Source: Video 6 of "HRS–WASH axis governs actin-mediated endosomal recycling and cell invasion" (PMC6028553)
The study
The authors study how membrane proteins are sorted at endosomes, and the part played by endosomal actin. Cargoes studied include MT1-MMP, a membrane-bound matrix metalloproteinase whose tail contains an actin-binding motif.

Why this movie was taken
It compares two versions of MT1-MMP in live MDA-MB-231 cells (human triple-negative breast cancer line). Left panel, labelled paCherry-MT1MMP: wild type. Right panel, labelled paCherry-MT1MMP-AAA: actin-binding mutant, residues LLY (571–573) changed to AAA. Red is photoactivatable mCherry fused to MT1-MMP, which fluoresces after a pulse of 405-nm laser light aimed at EEA1-positive endosomes. Green is GFP-EEA1, an early endosome marker; yellow is red and green overlap. The exact moment of the pulse relative to the first frame is not stated. The printed clock runs from 0 to 483 s over 69 frames, about 7 s apart if evenly spaced. No scale bar is visible.

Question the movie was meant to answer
What happens over time to the photoactivated MT1-MMP signal at EEA1-positive endosomes, and is it the same or different for the two constructs?

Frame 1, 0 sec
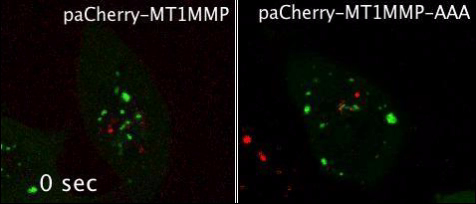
These breast cancer cells use MT1-MMP to cut collagen and other matrix at their surface, and they keep adjusting how much is there by endocytosing it and sorting it in early endosomes. EEA1 marks those endosomes: it binds PI3P and Rab5 on their membrane and helps tether them for fusion. From there, cargo can be recycled to the plasma membrane or retained and carried on towards late endosomes and lysosomes. In other work, WASH and Arp2/3 build branched actin patches on endosomes that help organise cargo into exit domains. The LLY motif could let the MT1-MMP tail engage that actin, and AAA should remove this contact. Photoactivation works as a pulse-chase, lighting only the MT1-MMP present at the targeted endosomes so its fate can be followed.

At the start, GFP-EEA1 sits on discrete endosomes over a faint cytosolic pool, clustered centrally in the wild-type cell and more dispersed in the mutant cell, though one cell each cannot tie that to the mutation. Most endosomes carry little visible mCherry. A few mCherry spots lie apart from EEA1, with partial overlap on a central structure in the mutant cell. This is probably a pre-pulse or barely activated state; the isolated spots could be already activated protein or autofluorescent lysosomes.

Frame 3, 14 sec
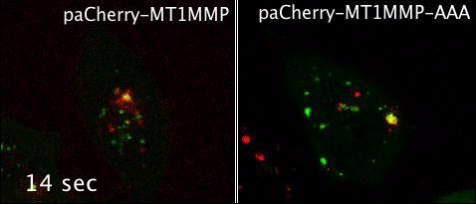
The 405-nm pulse has now lit the MT1-MMP held at one large early endosome in each cell, starting the chase between 7 and 14 s. Both endosomes carried EEA1 with little mCherry until then, so the wild-type and AAA proteins had each already reached an EEA1 compartment; losing the LLY motif does not prevent arrival there. This supports the earlier pre-pulse reading, and the isolated mCherry spots, present beforehand and little changed, are not products of this pulse.

The AAA signal sits compactly on its endosome, whereas wild-type MT1-MMP also fills an irregular zone around the EEA1 core and a small neighbouring endosome; about half of the new wild-type signal already lies off EEA1. That zone probably includes nearby vesicles or tubules caught by the laser in a crowded central region; very fast export is possible, but a single post-pulse time point cannot separate them. GFP-EEA1 dims across the wild-type cell by 7 s, before any activated signal appears, so the drop is a focus, bleaching or display effect rather than a response to activation.

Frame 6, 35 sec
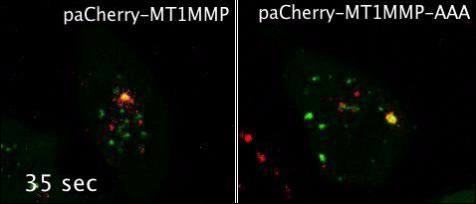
Both early endosomes still hold essentially all of their photoactivated MT1-MMP about 20 s into the chase, so neither wild type nor AAA empties in a rapid burst. The AAA protein stays overlapped with EEA1, with only small changes in outline and no visible carrier leaving.

The wild-type core also stays bright, and the mCherry zone around it holds its strength through 28 s. At 35 s that zone and the small neighbouring endosome look tighter and paler, but in this one frame the whole background of the wild-type panel, outside the cell too, drops almost to black. The apparent tightening therefore cannot be read as cargo leaving, and no difference in export can yet be claimed.

The EEA1 endosomes only jostle locally, as expected for vesicles tethered or moving in short runs. GFP-EEA1 partly brightens again in the wild-type cell, so its earlier dimming was probably focus or display scaling more than bleaching.

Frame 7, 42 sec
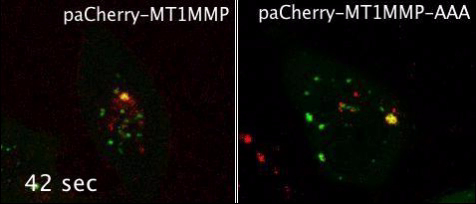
About half a minute into the chase, both early endosomes still retain photoactivated MT1-MMP, with their bright mCherry cores overlapping EEA1. Sorting out of these compartments, if under way, is therefore gradual for both proteins.

Around the wild-type endosome, a weak, diffuse mCherry signal extends among the neighbouring EEA1 endosomes, much as it did just after the pulse, and the zone next to the core is at most slightly weaker. The panel's background haze is back at its usual level, even outside the cell, so the dark frame just before was not biology, and the slight mCherry tint now on other endosomes is not evidence of cargo transfer.

The AAA protein remains compact on its endosome. A small mCherry spot now stands just beside it, possibly a bud, a carrier or a separate vesicle; one frame cannot show that it left the endosome. EEA1 endosomes in both cells mostly hold their positions.

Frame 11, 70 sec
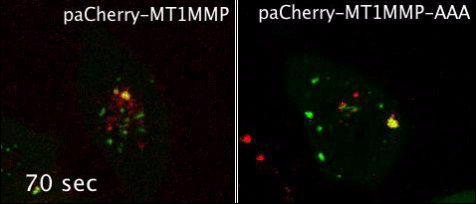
About a minute after activation, neither early endosome has emptied: the AAA protein remains concentrated in its EEA1 compartment, and wild-type MT1-MMP keeps a bright EEA1-positive core. The small mCherry spot beside the AAA endosome has not departed. It joins the endosome's edge as an mCherry-rich, EEA1-poor cap, then shows again as a short bump, so it is probably an attached bud or cargo subdomain, or a docked vesicle, rather than a released carrier.

Elsewhere in the mutant cell, a faint mCherry spot that sat against an untargeted EEA1 endosome at 28–35 s is still beside it at 49 s and lies farther away by 56 s. A weaker trace was there before the pulse, so it is probably a passing vesicle and not part of the activated pool.

Around the wild-type core, mCherry persists as weak, patchy signal among EEA1 endosomes and is slightly stronger farther out than just after the pulse, an early hint of outward spread without a trackable carrier. The small neighbouring endosome has brightened above its first post-pulse level, but its EEA1 rises with its mCherry, so it has probably come better into focus; delivery of new cargo remains possible.

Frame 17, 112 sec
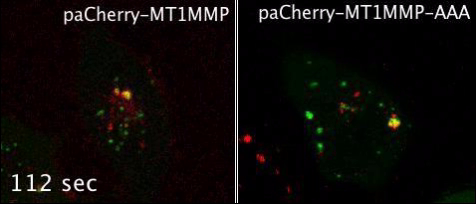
About 100 s after activation, wild-type MT1-MMP may be starting to reach the cell surface. Faint mCherry specks gather along the margin nearest the activated endosome from about 98 s and form a broken line there by 112 s, where almost none stood out at 70 s. A small EEA1 vesicle has sat just inside the same stretch of margin since about 70 s, so some of the signal may belong to peripheral endosomes. This fits recycling to the plasma membrane by carriers too small or fast to track at 7 s intervals, but each speck barely exceeds the background, so the line needs to persist or strengthen. The wild-type core still holds mCherry, and its small neighbour, brightest from 77 s, stays bright, so any export so far is partial.

The AAA protein stays on its EEA1 endosome. Its mCherry-rich bump stands clear of the rim as a separate spot from 77 to 91 s, is nearly gone at 98 s, and mCherry-rich patches are back at the rim by 105–112 s. That could be a docked vesicle, or one small carrier departing while another subdomain forms; the main pool does not shrink. No edge signal shows in the mutant cell, but its panel has an almost black background, so equally faint surface signal could be hidden. If the contrast in retention holds, LLY–actin contact may help cargo leave rather than enter these endosomes.

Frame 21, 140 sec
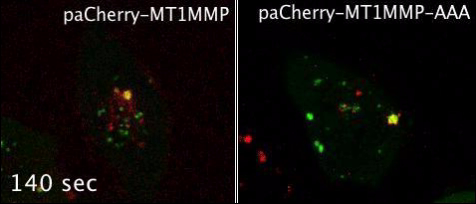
About two minutes after activation, the AAA protein is still held in its early endosome, which stays bright and EEA1-positive. The several EEA1-poor patches around its rim do not persist. By 126 s they give way mainly to one small mCherry bump, which remains beside the endosome at 140 s, slightly set apart. It could be an attached bud or a docked vesicle, but no release is visible.

Wild-type MT1-MMP also keeps a bright core, while its small neighbouring endosome is weaker by 140 s. Cargo may be leaving that neighbour, but its signal has recovered before. The faint specks at the nearby cell margin recur without strengthening and are sparser at 140 s, so surface delivery remains possible but unproven.

In the mutant cell, two untargeted EEA1 endosomes come together between 126 and 140 s, ending side by side but still distinct. EEA1 tethering before fusion would fit, though so would a chance encounter during transport.

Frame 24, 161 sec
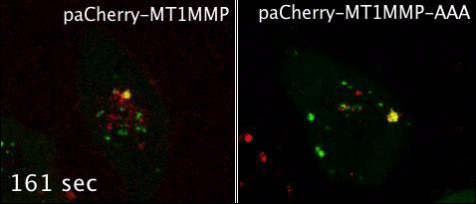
About 150 s into the chase, wild-type MT1-MMP is moving outward among the central membranes while its activated endosome keeps a bright core. The mCherry farther from the core has roughly doubled since just after the pulse, and the signal between the core, its small neighbour and the endosomes beyond resolves by 161 s into distinct patches, including a short elongated one. The share lying off EEA1 has hardly changed, at a little over half, because much of that membrane was lit by the pulse itself. The patches could be tubules or carriers sorting cargo out of the early endosome, but the elongated patch appears in a single frame and none can be traced from the core. The neighbour still holds mCherry, so it is not steadily emptying. Faint specks at the nearby cell margin recur at about the same strength, leaving surface delivery unproven.

The AAA protein remains on its EEA1 endosome. The small mCherry bump does not persist as a separate carrier: rim patches appear again at 154 s and the outline is compact at 161 s, favouring transient subdomains over release.

The two untargeted EEA1 endosomes that met earlier now shift and reorient as a pair, still two-lobed, which supports tethering over a chance encounter; complete fusion is not visible.

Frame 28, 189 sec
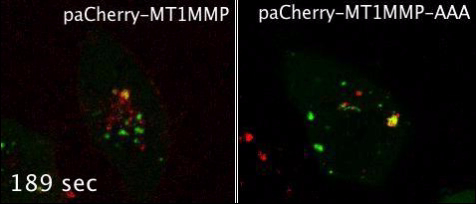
About three minutes into the chase, wild-type MT1-MMP is spread over a network of EEA1-poor membranes, while the AAA protein remains concentrated on its EEA1 endosome. In the wild-type cell, the patches seen at 161 s break up and regroup, and by 182–189 s they form loose, beaded strands between the activated endosome and the EEA1 endosomes beyond it. Sorting tubules or strings of carriers would look like this, but no carrier can be followed out of the core. The core becomes richer in mCherry relative to EEA1 by 189 s; EEA1 may be leaving it, though a focus shift is equally plausible. Faint margin specks recur without clear accumulation.

Around the AAA endosome, a small mCherry-rich bump appears, fades and reappears at the rim without visible release, again favouring a transient subdomain. Elsewhere in that cell, a central EEA1 structure resolves into a thin arc, perhaps a tubule or aligned vesicles. The tethered pair now looks like one elongated body, so fusion is possible, but rotation could hide two lobes.

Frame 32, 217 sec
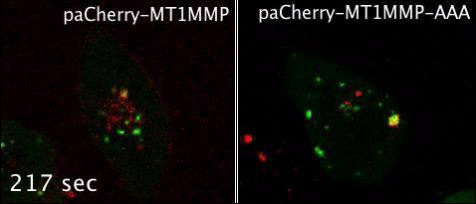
Just over three minutes into the chase, the activated wild-type endosome dims while MT1-MMP on surrounding EEA1-poor membranes persists. Its core shrinks and loses about a quarter of its mCherry between 189 and 217 s, as does the small neighbour, and the loose strands beyond break into finer, scattered mCherry specks. Core EEA1 falls by a similar fraction, so the ratio of cargo to endosome marker stays about constant. Selective export of cargo would lower that ratio, so this drop is better explained by the endosome moving out of focus or losing membrane as a whole, though other EEA1 endosomes in the cell stay bright. Over the longer chase, mCherry close to the core has about halved while that farther out has risen, which still fits gradual outward sorting. Faint mCherry also traces the nearby cell margin somewhat more continuously, favouring some surface delivery, although no carrier can be followed there.

The AAA protein remains bright on its EEA1 endosome. Rim patches come and go until 210 s, then the outline is compact again, without visible release. The central EEA1 arc separates into dots by 217 s, making aligned vesicles more likely than one stable tubule. The tethered pair remains elongated, so its fusion is still unresolved.

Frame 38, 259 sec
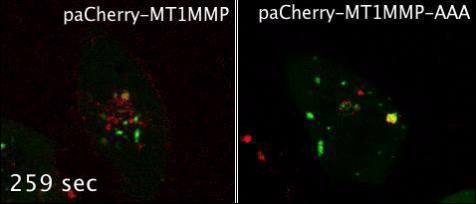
About four minutes into the chase, most visible wild-type MT1-MMP lies on EEA1-poor membranes, while the AAA protein is still concentrated on its activated early endosome. The wild-type core reaches its dimmest at 231 s and then partly recovers; its EEA1 dips and recovers with it, so a lasting focus change or loss of endosome membrane remains as likely as export. Its mCherry specks keep regrouping among the EEA1 endosomes. At 252 s a few discrete ones stand out between the cluster and one cell margin, and one is still there, fainter, at 259 s. Small carriers or fragmenting tubules probably hold this cargo, but none can be traced from the core. The margin signal persists at about the same faint level.

The AAA endosome extends irregular, mCherry-rich projections from 231 to 252 s, then becomes compact again without visible release. Its EEA1 falls by about a third over the same frames and returns at once at 259 s, so part of this is probably tilt or focus; short tubules or subdomains holding mutant cargo are possible. A small EEA1 vesicle beside it moves away with little mCherry, so it is not an obvious cargo carrier.

The tethered pair becomes a beaded, turning chain with a third small bead, making complete fusion less likely.

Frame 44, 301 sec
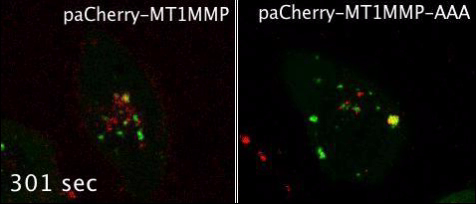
About five minutes into the chase, wild-type MT1-MMP gives its clearest hint yet of a carrier reaching the cell periphery. A discrete, EEA1-poor mCherry spot sits just inside one cell margin at 280 s, holds nearly the same place at 287 s, is fainter at 294 s and is gone by 301 s. A recycling vesicle that docks and then fuses, diluting its cargo into the plasma membrane, would look like this, but so would a vesicle leaving the focal plane. A fainter patch lies farther inward at 266 s, though it cannot be linked to this spot. Diffuse signal along the cell margin also strengthens slightly. The wild-type core dims no further and its EEA1 begins to recover, so a residual pool stays with EEA1; the EEA1-poor specks only regroup.

The AAA protein stays bright and compact on its endosome, with no comparable peripheral spot from that pool. The small EEA1 vesicle nearby, carrying little mCherry, comes back and touches the endosome's edge at 273–280 s, and an EEA1-rich bump is attached there at 294–301 s. An incoming early endosome is probably docking under EEA1 tethering, although it could be a bump of the same compartment. The older tethered pair shortens, turns and again shows two lobes by 301 s, further weakening the case for its complete fusion.

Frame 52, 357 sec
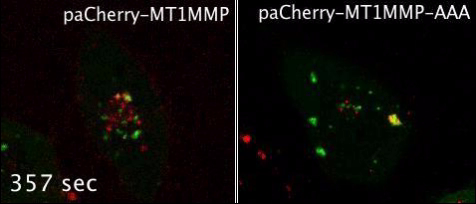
About six minutes into the chase, wild-type MT1-MMP is split between a residual EEA1-positive pool and many discrete EEA1-poor spots, which rearrange among the endosomes without travelling far. The core's EEA1 recovers to about four fifths of its early brightness, but its mCherry does not follow and stays near two thirds. Cargo has therefore fallen relative to the endosome marker, the first sign of loss from the core that a focus shift does not easily explain, though bleaching could add to it. The small neighbouring endosome brightens abruptly at 315 s, its mCherry about doubling while its EEA1 rises less, and then stays bright; it may have received cargo, or moved into focus. mCherry along the cell margin now runs faintly around much of the outline and is stronger than in the first minute, fitting slow delivery to the plasma membrane. One EEA1-poor spot beyond the cluster stays almost stationary; it was present before the pulse, so it is not exported cargo.

The AAA protein remains concentrated in its early endosome. An EEA1-rich lobe stands out on one side at 308 s, where the small vesicle had docked, and then merges into the outline. A faint mCherry speck recurs on the margin-facing side and is clearly apart by 350–357 s, so minor mutant export is possible, but its detachment is not resolved.

Elsewhere in the mutant cell, small EEA1 vesicles join a larger one from 336 s, staying two-lobed until 350 s and looking like one elongated body at 357 s, as in tethering and perhaps fusion. The older tethered pair looks more compact, leaving its fusion open again.

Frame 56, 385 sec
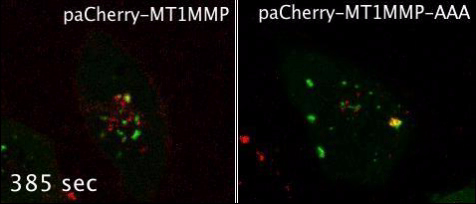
Wild-type MT1-MMP may now be spreading outward from the central endosome cluster, while the AAA protein stays in its early endosome. Faint EEA1-poor mCherry spots appear at 371 s between the cluster and the nearest cell margin. They change position by 378 s, and by 385 s a diffuse band of signal occupies that space. Small carriers dispersing towards the plasma membrane would fit, but their direction cannot be followed at 7 s intervals, and the band appears in only one frame. mCherry along the cell margin has kept rising and now stands at roughly twice its first-minute excess over the surroundings, on both sides of the cell, more than on the untargeted neighbour. Part of the activated MT1-MMP is therefore probably reaching the plasma membrane, although the signal stays faint. The central EEA1-poor spots become finer and weaker, consistent with dispersal, although bleaching or focus could contribute. The core keeps its EEA1 with a reduced mCherry pool.

The AAA endosome changes outline but stays bright, without visible release. The speck on its margin-facing side hardly moves, so it is more likely a docked vesicle or paused carrier than one in active transit. The isolated central mCherry spot, present since before the pulse, is lost at 357–364 s and partly returns from 371 s, showing how focus alone can hide a vesicle.

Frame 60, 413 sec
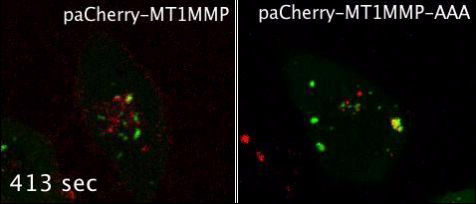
Nearly seven minutes into the chase, wild-type MT1-MMP remains mainly on EEA1-poor membranes among the endosomes, with a residual EEA1-positive pool whose mCherry is now a little over half its early level although EEA1 there has largely recovered. The diffuse outward band fades after 385 s, then weak signal reaches inward from the margin again by 413 s. mCherry outlines the cell margin at about its strongest so far, which fits surface delivery. The neighbouring untargeted cell has a weaker fringe that has also risen a little, so part of the increase could be background. Central mCherry spots are clear again, so their weakening at 385 s was probably fluctuation rather than dispersal.

The AAA protein is still held in its early endosome, which keeps more than four fifths of its mCherry and becomes more lobed and relatively EEA1-rich from 399 s, perhaps through the docked endosome or reshaping. Its margin-facing speck is no longer evident, while faint specks lie farther along that margin from 392 s. Minor escape is possible, but they cannot be traced to this endosome. The isolated central mCherry spot that predates the pulse is fully bright again from 392 s in the same place, so its absence was probably focus.

The second pair of EEA1 endosomes has rounded into one compact body by 399 s, keeping their combined EEA1, which makes fusion likely there.

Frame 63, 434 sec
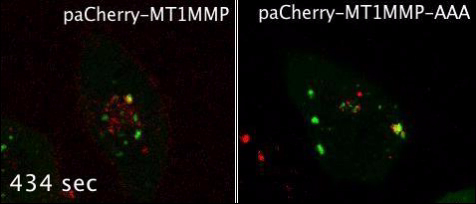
About seven minutes into the chase, the AAA protein still occupies EEA1-positive membrane, but its endosome is now clearly a cluster of at least two parts. A small lobe on the margin-facing side separates slightly at 420 s, closes up and looks EEA1-rich at 427 s, then stands out again as an elongated body by 434 s. It carries both EEA1 and mCherry, so it is more likely a tethered endosome or a constriction of the same compartment than an EEA1-poor recycling carrier. It may share cargo with the main body, though overlapping signal cannot show transfer. Total mCherry on the cluster drops by about 15% between 413 and 434 s, and EEA1 by somewhat less, so some mutant cargo may be leaving, or the parts may be drifting out of focus. The faint speck farther along the margin barely moves, which weakens the case for active mutant export.

Wild-type MT1-MMP keeps its earlier division between a residual EEA1-positive core and surrounding EEA1-poor membranes. These spots regroup and look finer by 434 s, without a traceable carrier. The margin signal fluctuates from frame to frame but on average stays well above its first-minute level, so some surface accumulation is likely though faint.

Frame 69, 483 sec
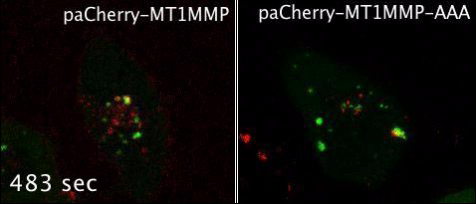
By the end of the movie, about 470 s into the chase, wild-type MT1-MMP lies mainly on EEA1-poor membranes and faintly along the cell margin, while the AAA protein remains concentrated in its EEA1-positive cluster. The wild-type core has lost nearly half its early mCherry while its EEA1 is close to the early level. Its small neighbour shows mCherry again from 448 s, through retention, new delivery or focus. A faint spot near one margin recurs from 462 s, and the mCherry outline of the cell persists, fitting surface delivery.

The AAA cluster has also lost ground: it keeps about two thirds of its post-pulse mCherry with little change in EEA1. Most of its drop comes in the last minute or so, when it reshapes, so mutant exit looks delayed rather than blocked, unless bleaching accounts for it. A separate mCherry speck appears beside it at 448 s and persists faintly, so minor escape is possible, although its departure is not seen. The attached lobe draws in by 483 s, leaving an elongated body with an mCherry-rich side and an EEA1-rich side.

The contrast supports the LLY motif aiding exit rather than arrival, probably by holding cargo in actin-supported export domains. The same residues also bind AP-2 and GRASP55 and include a phosphorylated tyrosine (PMC10049710), so loss of actin contact is not the only explanation. One cell each and wild-type signal lit outside the core at the start limit the inference; actin itself is not shown.

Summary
Breast cancer cells control surface MT1-MMP by endocytosing it and sorting it in EEA1-positive early endosomes for recycling or degradation. Photoactivation between 7 and 14 s lit the MT1-MMP held at one large early endosome per cell, so both proteins had already arrived there. In the wild-type cell about half of the lit protein lay off EEA1 from the first frame, and that share rose only modestly. What changed was its place: mCherry close to the core fell by half or more while that farther out about doubled, forming patches by 161 s, loose strands by 189 s and scattered spots later. The core dimmed from 189 to 231 s together with its EEA1, so that step may be focus; EEA1 then recovered while mCherry did not, ending near half its early level. mCherry along the wild-type cell margin rose slowly from about 98 s to more than twice its first-minute level, more than on the untargeted neighbour, consistent with surface delivery. The AAA protein kept more than four fifths of its signal until 413 s, repeatedly forming mCherry-rich rim patches, then fell to about two thirds as its endosome became lobed.

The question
The movie answers this partly. Wild-type MT1-MMP spreads outward, its core pool falls relative to EEA1 and signal appears at the cell margin, whereas the AAA protein remains concentrated at its EEA1 endosome for most of the chase (compare 70, 189, 357 and 483 s). This supports the LLY motif helping export rather than arrival. The difference is one of degree by the end, because AAA mCherry also falls relative to EEA1 after 413 s. Export itself is not directly seen: no carrier is followed out of the core. One cell each, possible bleaching, and different display settings limit the comparison; the AAA panel's near-black background could hide a faint margin signal. The mutated residues also bind AP-2 and GRASP55 and include Tyr573 (PMC10049710), so the movie cannot assign the effect to actin alone.

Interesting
First, the AAA protein forms EEA1-poor caps (70, 189 s) and ends segregated from EEA1 (483 s). Cargo might enter export domains without LLY but fail to be stabilised or released there. In other work, branched actin keeps endosomal WASH domains small and separate (PMC3380866). Moderately confident of segregation, less of the mechanism; docked vesicles could look similar. Super-resolution imaging with WASH, retromer and actin markers would test it.

Second, the wild-type margin signal builds up slowly around the outline while few carriers are seen, as expected if cargo is diluted into the plasma membrane. Moderate to low confidence, because it is only slightly above background and the untargeted neighbour's fringe rises a little too. Surface-selective imaging (TIRF or a pH-sensitive tag) with matched display for both constructs would test it.

Third, early endosomes in the mutant cell meet with different outcomes. One pair joins by 140 s and turns together, showing two lobes again at 301 s, so prolonged tethering is likely. Another joins at 336 s and is one compact body by 399 s, so fusion is likely. A small EEA1 vesicle also appears to dock on the activated endosome by 273–308 s. Faster imaging with a lumenal content-mixing assay would decide.

